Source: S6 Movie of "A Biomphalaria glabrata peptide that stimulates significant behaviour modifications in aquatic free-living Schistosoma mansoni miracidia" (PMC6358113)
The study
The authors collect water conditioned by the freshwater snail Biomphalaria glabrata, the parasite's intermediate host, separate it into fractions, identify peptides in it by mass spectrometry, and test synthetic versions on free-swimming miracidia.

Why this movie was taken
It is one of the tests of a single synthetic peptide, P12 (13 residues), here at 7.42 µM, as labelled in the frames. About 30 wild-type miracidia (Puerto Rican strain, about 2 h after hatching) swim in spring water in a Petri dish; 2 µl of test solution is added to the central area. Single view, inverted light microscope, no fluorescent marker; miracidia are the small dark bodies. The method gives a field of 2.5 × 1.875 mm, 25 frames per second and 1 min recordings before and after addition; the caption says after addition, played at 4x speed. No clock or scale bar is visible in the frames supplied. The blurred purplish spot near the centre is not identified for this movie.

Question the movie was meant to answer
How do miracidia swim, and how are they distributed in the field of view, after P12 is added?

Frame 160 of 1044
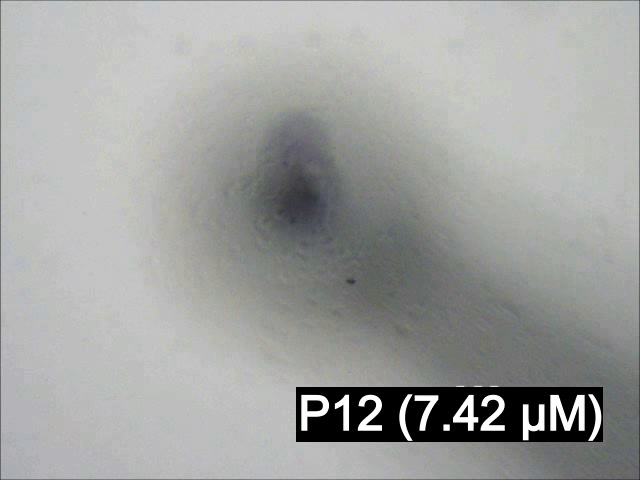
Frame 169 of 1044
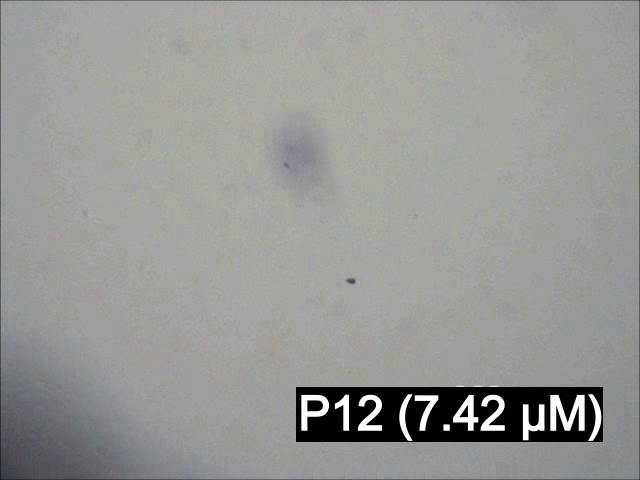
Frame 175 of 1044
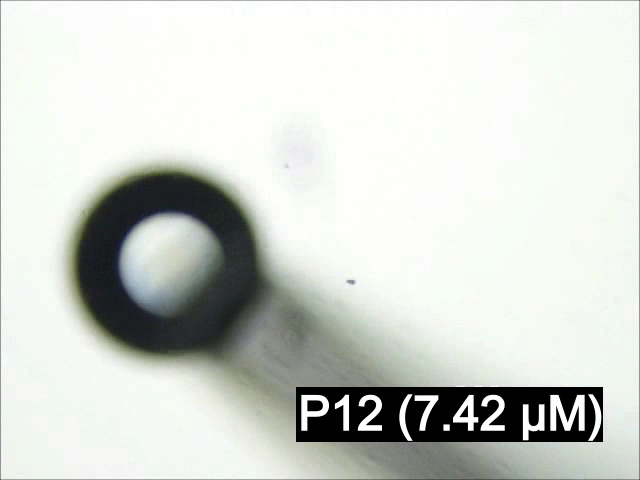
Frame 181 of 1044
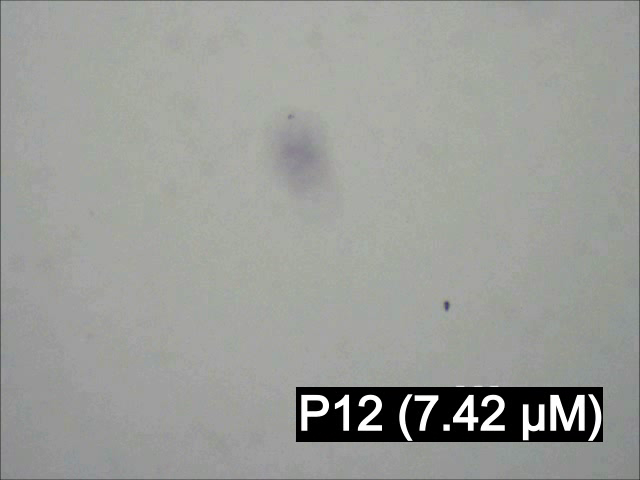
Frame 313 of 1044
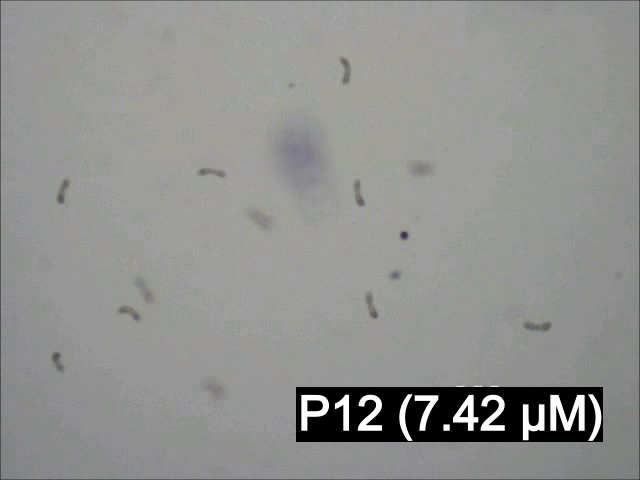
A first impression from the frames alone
Early filling looks faster than passive capture of the baseline traffic. Seen (earlier counts): about half a dozen larvae crossed in about 21 s before dosing, yet 11-13 were present about 20 s after it. Inference: if the field merely trapped every larva that happened to enter at the baseline rate, only about 5-6 would be expected by then. The excess suggests a capture zone larger than the field, inward-biased steering from outside, or inflow caused by dosing. It bears directly on whether P12 only retains larvae or also draws them in. Counts are small, and larvae crossing at other depths may have been missed before dosing.

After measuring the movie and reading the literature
Early crowding after dosing may be ordinary trapping
In one movie, parasite larvae build up in view after a snail peptide is added somewhat faster than the pre-dose traffic would predict if every arrival stayed, but the counts are too small to show that the peptide draws larvae in from outside.

A miracidium finds its snail largely by changing how it swims where snail chemicals are present. The question is whether the early crowd after P12 needs more than holding on to passers-by. The tests that would decide it, tracking larvae outside the field and water-only dosing in the same session, cannot be run on these files.

The raw counts stand. Nine larvae crossed the field in 160 file frames before dosing, and by eye 9 of 9 match the authors' own tracks of this recording in Fig 5A. That answers the worry about larvae missed at other depths. After the pipette withdrew the field was empty; it then held about 12 by frame 313.

The inference is weaker. A leak-free trap fed at the baseline rate should hold 7.5 larvae by then, and nine baseline events leave a range of 2 to 16. The observed 11.6 lies inside it (P = 0.17). All 15 time bins stay inside the envelope: the first nine lie above its mean, the next three match it and the last three fall below. The paper's six-trial mean baseline, 41 per minute, would predict about 15, although this movie's own baseline was lower.

Some evidence points the other way. Real larvae leaked out, so matching a leak-free trap needs additional entries. By hand I count ten or eleven entries in frames 187-241 against about three expected (P = 0.01). Individuals cannot be told apart, turned-back larvae may be counted twice, and I chose the window after seeing the data; against the last 20 baseline frames the difference vanishes (P = 0.52). The paper's larvae-per-minute measure also rises 2.4-fold at the top dose, but it does not separate new from returning larvae.

Could dosing itself pull larvae in? In two of two control movies traffic did not rise: two entries after against about six before, and none against about seven. These are other sessions with few larvae, sorted by eye. No other P12 movie had a usable baseline, so the effect was seen in one movie only.

The paper already plots more larvae per minute after the top dose only. A related study reports more larvae entering the field after snail water but not plain water, and a later wide-field study explains P12 accumulation by turning and slowing in a gradient.

My verdict: the early filling is real, but 'faster than passive capture' is not established. Retention with repeat entry and irregular traffic is the simplest account, and it is itself inferred.

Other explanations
1. Active area larger than the field, so larvae are slowed outside it and wander in. About 17%. For: filling is gradual; 2 µl in thin water may spread beyond the field; the later pan (supplied frames 655-774) shows few larvae elsewhere, though retention alone gives that too. Against: nothing direct; the outside is not filmed during filling, so untested.
2. Pipetting drew in or disturbed larvae. About 13%. For: a grain shifted about 100 px during dosing and drifted afterwards; extra traffic starts within seconds, early for diffusing peptide. Against: the field was empty at 185-187; in S4 two entries in about 168 frames after dosing against about six in 319 before, in S3 none in about 130 against about seven in 225. Pooled: 2 after against about 13 before, P = 0.06 towards fewer. These counts were sorted by eye from detections that include debris and stage shifts, from other sessions with few larvae: a weak test.
3. Directed steering up a gradient. About 6%. For: nothing measured here. Against: a check describes S. mansoni accumulating by turning and contrasts that with directed taxis. Not tested in this movie.
4. Baseline undercount or a slower true baseline. About 4%. Against: low-threshold detection and 9 of 9 matched author tracks. For: the paper's six-trial mean baseline is higher than this movie's.

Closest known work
Nearest on the measurement: PMC6744689 (opened, passages): number of miracidia entering the field within 1 min rose after susceptible-snail water, not after pH-neutral water. Differs: snail water, no P12, no trap model.
Nearest on the mechanism: PMC12704881 (opened, passages): P12 and homologues in gradients with a wide view; accumulation treated as the outcome of chemoklinokinesis, turning increased on leaving the cue region. Differs: choice arenas, not a dropped pulse followed second by second.
PMC6358113 (source, opened): same recording; more larvae per minute after the top dose.
PMC9589101 (opened, passages): snail water raised tracks per minute by 154%, with slowing and longer stay.
PMC7369018 (bird schistosomes): title and abstract opening only.
Left as new: only the comparison of the filling curve with a perfect trap, which came out inconclusive.

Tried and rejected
Missed out-of-focus baseline larvae: rejected. Larvae carried in by the drop: rejected, field empty at 185-187. General dosing inflow: not seen in S3 or S4, weak test. Clock error: avoided by working per frame. An automatic count over all movies returned nothing and saved no file; not used. A check also picks up debris, a drifting fibre and stage shifts, which I excluded by eye. S1, S2, S9 and S10 not opened (five-movie limit). Larvae behind the caption box are hidden before and after.

